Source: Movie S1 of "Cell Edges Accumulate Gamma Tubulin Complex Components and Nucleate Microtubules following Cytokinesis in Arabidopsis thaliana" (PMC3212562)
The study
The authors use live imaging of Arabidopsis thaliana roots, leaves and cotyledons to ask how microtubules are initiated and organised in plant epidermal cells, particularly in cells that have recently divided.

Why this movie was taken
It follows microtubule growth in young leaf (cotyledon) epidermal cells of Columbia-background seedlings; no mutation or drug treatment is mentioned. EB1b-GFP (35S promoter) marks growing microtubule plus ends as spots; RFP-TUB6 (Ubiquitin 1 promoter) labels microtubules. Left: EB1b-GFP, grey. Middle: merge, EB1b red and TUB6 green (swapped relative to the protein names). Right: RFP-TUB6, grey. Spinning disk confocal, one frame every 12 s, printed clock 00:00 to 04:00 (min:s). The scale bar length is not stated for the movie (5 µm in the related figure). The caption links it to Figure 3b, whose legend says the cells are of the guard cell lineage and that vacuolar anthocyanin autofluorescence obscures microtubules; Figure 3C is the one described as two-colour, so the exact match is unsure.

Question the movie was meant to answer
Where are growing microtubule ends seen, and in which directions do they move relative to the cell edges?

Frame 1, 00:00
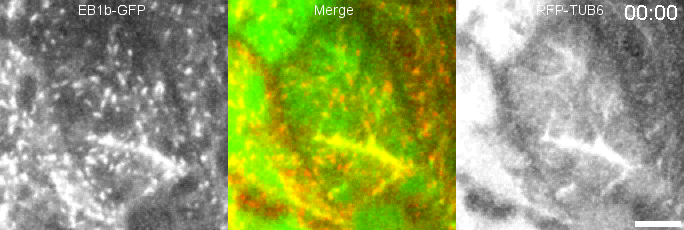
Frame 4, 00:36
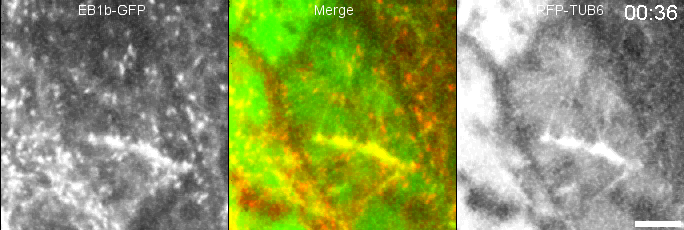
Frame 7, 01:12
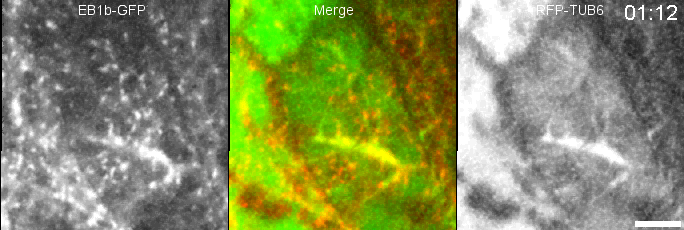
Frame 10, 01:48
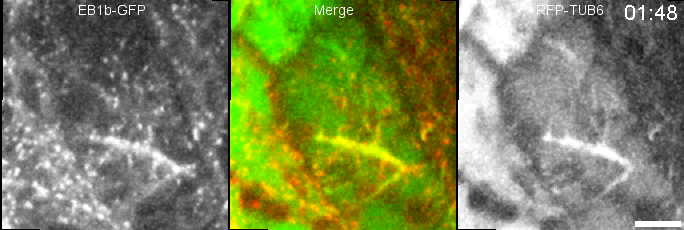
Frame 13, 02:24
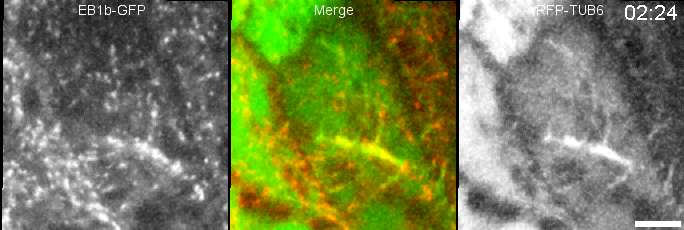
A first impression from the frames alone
Only one edge of the small cell carries a dense, lasting bundle. The band is bright in both markers throughout, while the edge meeting it at the corner carries a thin strand that comes and goes. If the band is the youngest wall, edge enrichment may depend on wall age and fade as the wall matures. It could also reflect edge angle, curvature or focal depth. The contrast is seen; wall age is inferred, and the cell's shape only suggests a stomatal-lineage division.

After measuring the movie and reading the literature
Newest cell edge brightest; one neighbour weaker
In one small leaf cell, the wall the authors treat as newly built carries the thickest microtubule bundle, a neighbouring edge carries a weaker one near their shared corner for almost the whole movie, and a third edge shows none.

After a plant cell divides, microtubules gather where the new wall meets the cell's outer face. The first reader saw one dense edge in a small triangular cell, an intermittent strand on the next edge, and proposed wall age as the reason. The decisive test, following edges from known divisions, cannot be run here: no division was filmed, and the evidence is one cell in one focal plane.

The ranking of its three edges is real. Drift is negligible. Mean contrast in EB1b and TUB6 is 83.5 and 70.1 on the band, 47.5 and 25.7 on the right edge, -1.2 and -11.0 on the left; the band is partly saturated, so its lead is understated. The right strand does not come and go. Near the corner it exceeds the 99th percentile of random lines in 18 of 21 frames for TUB6 and 19 of 21 for EB1b. TUB6 dims and shortens more than background; EB1b does not vary beyond it. TUB6 covers about 3 µm, whereas EB1b runs further. A bright neighbour could hide a faint strand on the left edge.

The age reading is mostly the authors'. Movie S1 is captioned as spots leaving newly formed edges, and Figure 3B marks this band. They report nucleation proteins on new crosswall edges, none noticeable on edges shared with parental walls, and loss at expansion.

Growth directions agree only in part. Spots move net away from the band on its upper side (13 of 20 frame pairs, p=0.014) and toward the left edge (3 of 20 away, p=0.001). Inside the triangle I could not recover the outward movement the authors draw (10 of 20, p=0.165), so the test is weak there. Movement is net toward the right edge (6 of 20 away, p=0.010, about 0.05 after correction), which argues against that edge still starting microtubules.

Figure 2B does bracket nucleation protein on two meeting edges in two leaf cell groups, without comment on wall age. Against a simple age scale, Figure 1A shows similar peaks on successive root crosswalls, and Figure S2 shows none just after cytokinesis. Graded edge signal by orientation is known in lateral roots. Angle, curvature, depth, or a bundle bending round the corner remain open. Movie S2 cannot test any of this.

The main contrast is thus the source paper's own result. What is left is a weak lead from one cell: a second edge with a partial bundle, of unknown age and cause.

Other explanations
1) Focal depth or wall tilt: one plane, and GCP signal changes with depth. The right edge carries EB1b along its length, so it is not simply out of focus. Contributor, 0.3; untestable without a stack.
2) Edge angle or curvature: CLASP and GCP2/3 are uneven among edges and a review says geometry may explain it. Nothing here separates it from age. 0.3, not exclusive.
3) The right strand is a continuation of the band round the corner, or microtubules arriving at an older edge, rather than nucleation there. For: TUB6 confined to about 3 µm from the corner, and net EB1b movement on the triangle side is toward this edge (6/20 pairs away, p=0.010; 0.05 after correction for 5 strips). Against: EB1b continues to the far end, and Figure 2B brackets GCP2 on two meeting edges of a wedge-shaped cell. 0.45.
4) Bright neighbour hiding a weak strand on the left edge, where contrast is negative: 0.25 that weak enrichment is missed.
5) Phragmoplast remnant: against, band steady for 4 min and the authors saw a gap between phragmoplast loss and edge signal in roots. 0.07.
6) Drift: excluded. Bleaching touches only the slow TUB6 trend.

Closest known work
PMC3212562 (opened; source, nearest): same field, same new-edge enrichment and its loss with maturation. Left as new: only that in this one cell a second edge holds a weaker, corner-limited bundle.
PMC6748828 (opened by passages): in lateral roots GCP2 is on longitudinal and transverse edges, about two-fold enriched on transverse; graded edges already shown, but by orientation, not age, and in another organ.
PMC7318577 (opened by passages): review; uneven GCP2/3 and CLASP among edges, geometry or edge identity unresolved.
PMC9096829 (opened by passages): review; CLASP and transfacial bundles at newly formed transverse edges, lost at transition.
PMC5812663 (opened by passages): simulation of different microtubule stability on new and old faces; theory.
PMC4766369 (opened by passages): RAB-A5c edge domain; not microtubules by wall age.

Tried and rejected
That the right edge also sends out microtubules: strip test gave net movement toward it (6/20 pairs away, p=0.010) and nothing outside it (9/20, p=0.41), so not supported. The same test did not recover the authors' outward arrows on the band's triangle side (10/20), so it has limited power there; strips up to 28 px overlap in so small a cell. An earlier correlation was ambiguous beside the right edge (peak 2 px). 'Comes and goes' rejected. Band ratios of a check discarded: straight path missed the curved band. A check failed on a missing module; checks opened unrelated papers by wrong ids.

